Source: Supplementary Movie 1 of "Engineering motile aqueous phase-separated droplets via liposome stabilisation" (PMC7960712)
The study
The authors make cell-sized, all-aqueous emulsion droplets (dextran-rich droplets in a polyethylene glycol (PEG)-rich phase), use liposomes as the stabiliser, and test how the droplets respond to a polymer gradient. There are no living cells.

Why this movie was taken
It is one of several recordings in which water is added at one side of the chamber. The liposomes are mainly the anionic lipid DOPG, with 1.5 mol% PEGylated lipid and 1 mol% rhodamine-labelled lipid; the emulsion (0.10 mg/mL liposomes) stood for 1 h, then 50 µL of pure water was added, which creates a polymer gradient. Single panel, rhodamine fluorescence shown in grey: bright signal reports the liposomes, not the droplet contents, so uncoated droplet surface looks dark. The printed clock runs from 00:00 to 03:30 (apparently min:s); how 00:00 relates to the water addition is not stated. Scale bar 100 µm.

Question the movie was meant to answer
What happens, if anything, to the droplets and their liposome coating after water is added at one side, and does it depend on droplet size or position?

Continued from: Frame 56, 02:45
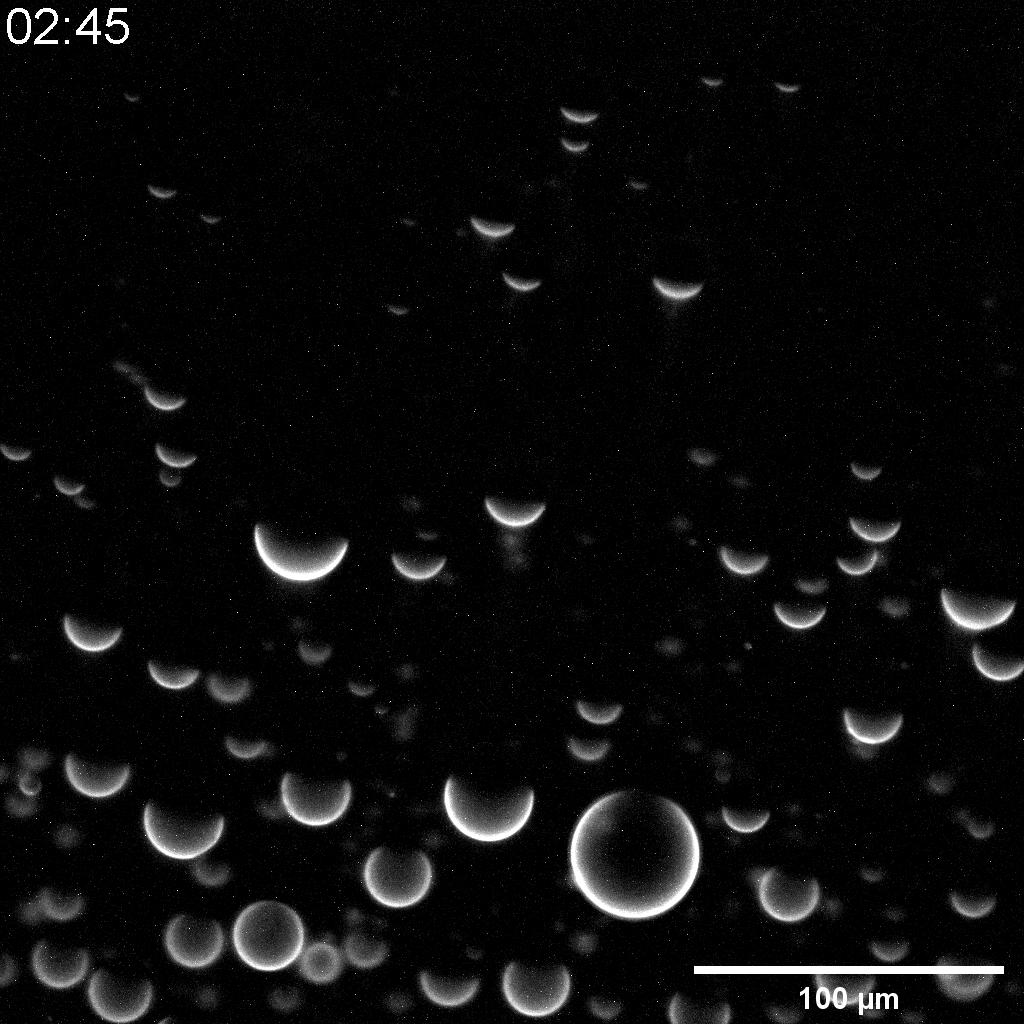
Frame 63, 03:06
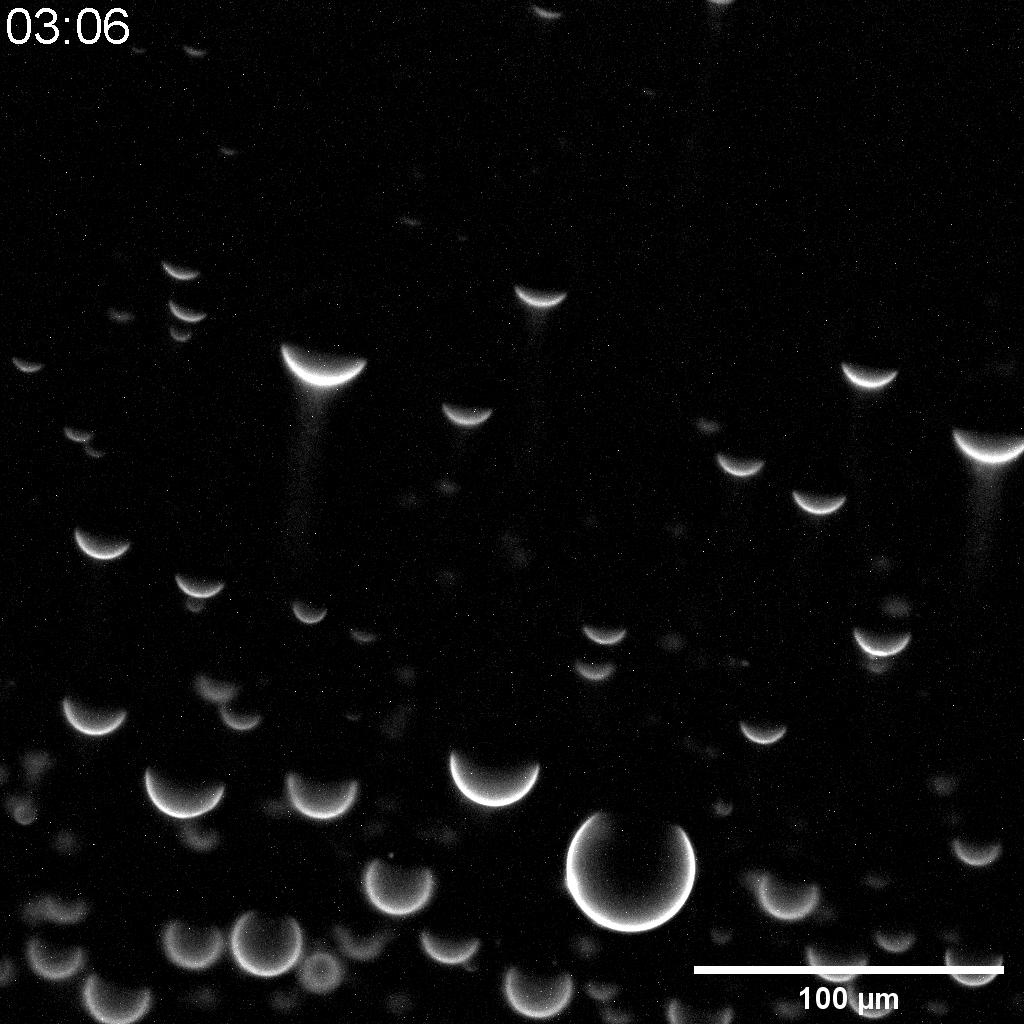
The 40 µm droplet, the largest here, is now clearly polarised: its thinned coat gives way to a bare pole about 25 µm wide facing the presumed water side. The gap persists when focus returns to the same level, so it is real. A brightly coated droplet only about 21 µm across and slightly farther back opens over the same period, and a bright ring of about 13 µm beside it stays closed, so coat density and position probably delay polarisation at least as much as size. The 40 µm droplet still drifts back about 4 µm, so opening precedes any propulsion.

The cup about 30 µm wide shows the next stage, accelerating from roughly 1.8 to over 4 µm/s. Its coat contracts into a shallower rear cap while a liposome wake grows to about 50 µm; a large neighbour behaves similarly. Interfacial flow probably drives liposomes to the rear pole and sheds them faster as speed rises.

A brief focus shift at 02:54 sharpens many small, slow droplets while blurring the fast cups, strengthening the case for lift-off. A cup about 16 µm wide and one about 13 µm wide coalesce into one of about 18 µm, conserving volume, while another close pair advances 25 µm unfused.

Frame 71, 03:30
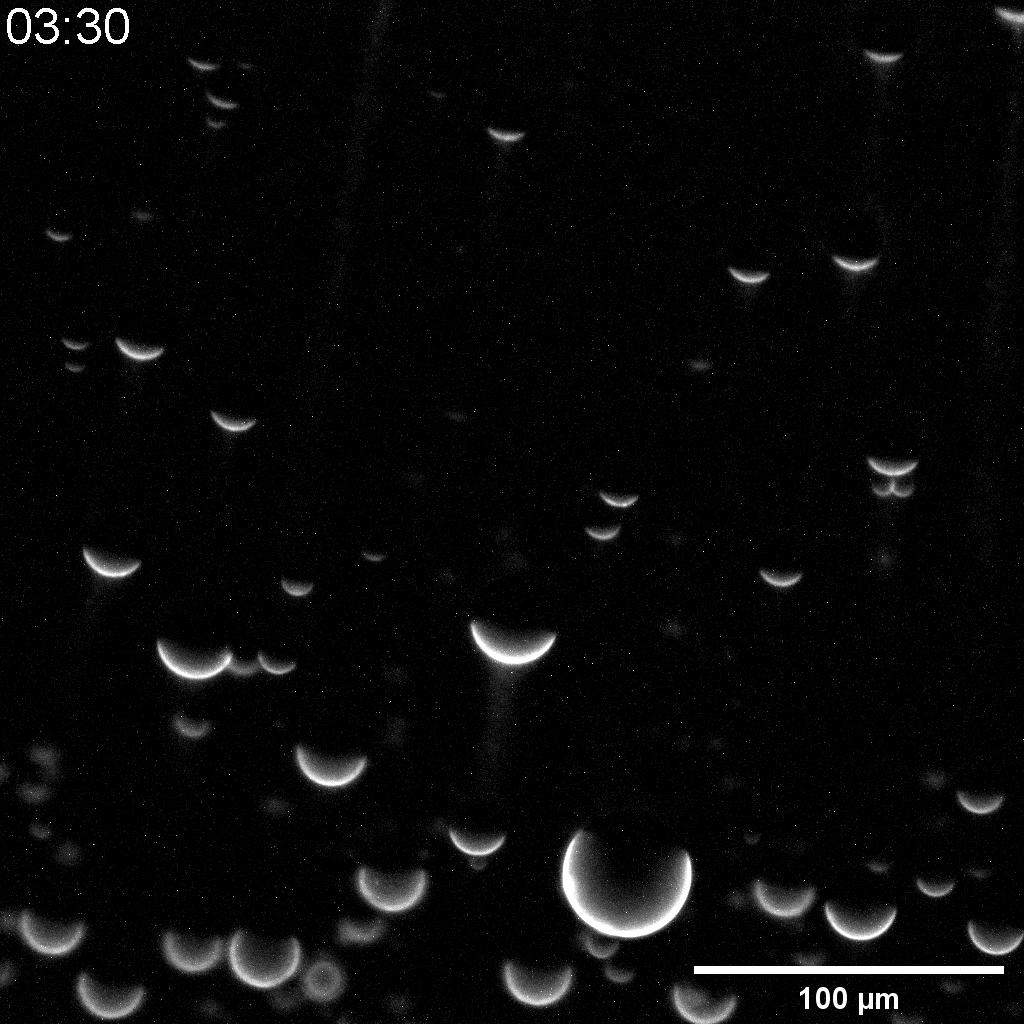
The large droplets now show successive stages of one sequence: bare pole, launch, then liposome shedding. On the 40 µm droplet the gap widens from about 27 to 35 µm while its backward drift slows to under 2 µm, so it may be nearing launch. A cup about 28 µm wide has launched, covering about 46 µm and accelerating from roughly 1 to 2.6 µm/s; its wake appears only as it speeds up. The 30 µm-wide cup exits at over 7 µm/s with a narrowing cap, leaving a faint streak along its path; it outpaces smaller cups, including some that set off ahead of it. That size dependence favours Marangoni propulsion, and the lingering streak favours movement through relatively still fluid over bulk flow, probably with interfacial stress stripping the coat rearward.

One cup sweeps a small droplet from its leading side to its rear, where two passengers now ride unfused. Another cup's passenger vanishes within 3 s, probably by coalescing.

Overall, polarisation follows position and time, with denser coats probably opening late, and large droplets, though some start late, become the fastest; a small, brightly coated, now defocused ring still stays closed.

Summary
Dextran-rich droplets in a PEG-rich phase carry a coat of adsorbed liposomes that can slide along the interface. Under the polymer gradient, each droplet gathers this coat into a rear cup and then moves bare pole first. Polarisation is already under way at 00:00, strongest at the end of the field the bare poles face, presumably the water side, and it spreads into the ringed population through 03:30. Motion is clear by 00:27, and the 30 µm droplet exceeds 7 µm/s by 03:18. Faint liposome wakes trail the fastest cups from about 01:15 and are conspicuous by 02:03, while many caps become shallower. The 40 µm droplet's water-facing coat thins from about 01:50, opens between 02:45 and 03:06 and is widely bare at 03:30. The recording continues to 05:00: this droplet launches after about 03:50, sheds a long wake and exits at about 9 µm/s. Close pairs repeatedly coalesce into single, same-facing cups. Marangoni flow, driven by lower interfacial tension at the diluted pole, probably explains both coat displacement and propulsion; tension falls near the critical point in this polymer system (PMC6465328). Droplet diffusiophoresis and height-dependent bulk flow may contribute; neither tension nor flow was measured.

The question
The droplets polarise, migrate toward the presumed water side, sometimes coalesce, and finally shed part of their coat. Position matters clearly: bare poles appear first at the end they face (00:00) and later farther back (00:51-03:30). Size hardly predicts polarity at 00:00. The 30 and 40 µm droplets do polarise late, but so does a brightly coated 21 µm one, and a small bright ring is still closed at 03:30, so coat density probably matters. Size affects speed: from about 00:51, wider cups at a similar distance along the field generally go faster, and the fastest exits are those of the 26, 30 and 40 µm droplets in rising order (about 5, 7 and 9 µm/s), although these also come later. The movie answers what happens clearly, but cause only partly: it misses the onset, does not show the water side, and has no untreated field. In companion recordings where PEG-rich or dextran-rich phase is added instead, no rear cups form, so it is not simply adding liquid that polarises droplets. In another, some droplets without liposomes still move, so the coat is probably not the engine.

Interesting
First, polarity returns after coalescence (00:27-02:24). One product looks almost ringed when it forms, then opens a same-facing bare pole within about 3 s (00:39-00:42), so the gradient seems to re-form the cup actively; other merged coats may simply keep their orientation. Rotating the gradient, or fusing droplets with differently labelled coats, would test this.

Second, fast droplets shed liposomes (from about 01:15), so propulsion may use up their stabiliser. Shedding is fairly certain; whether it alone shrinks the caps is not, because compaction could contribute. Measuring total coat fluorescence per droplet in z-stacks, and imaging labelled dextran to check that droplet contents are not lost, would test this.

Third, polarised droplets can wait before launching, and cups carry small passengers unfused (02:45, 03:30). Release from the wall may trigger launch, and remaining liposomes may keep passengers separate. The behaviours are clear, though overlap in depth makes some contacts uncertain; both explanations are guesses. Three-dimensional tracking with tracer beads, and varying wall coating or liposome concentration, would test them.

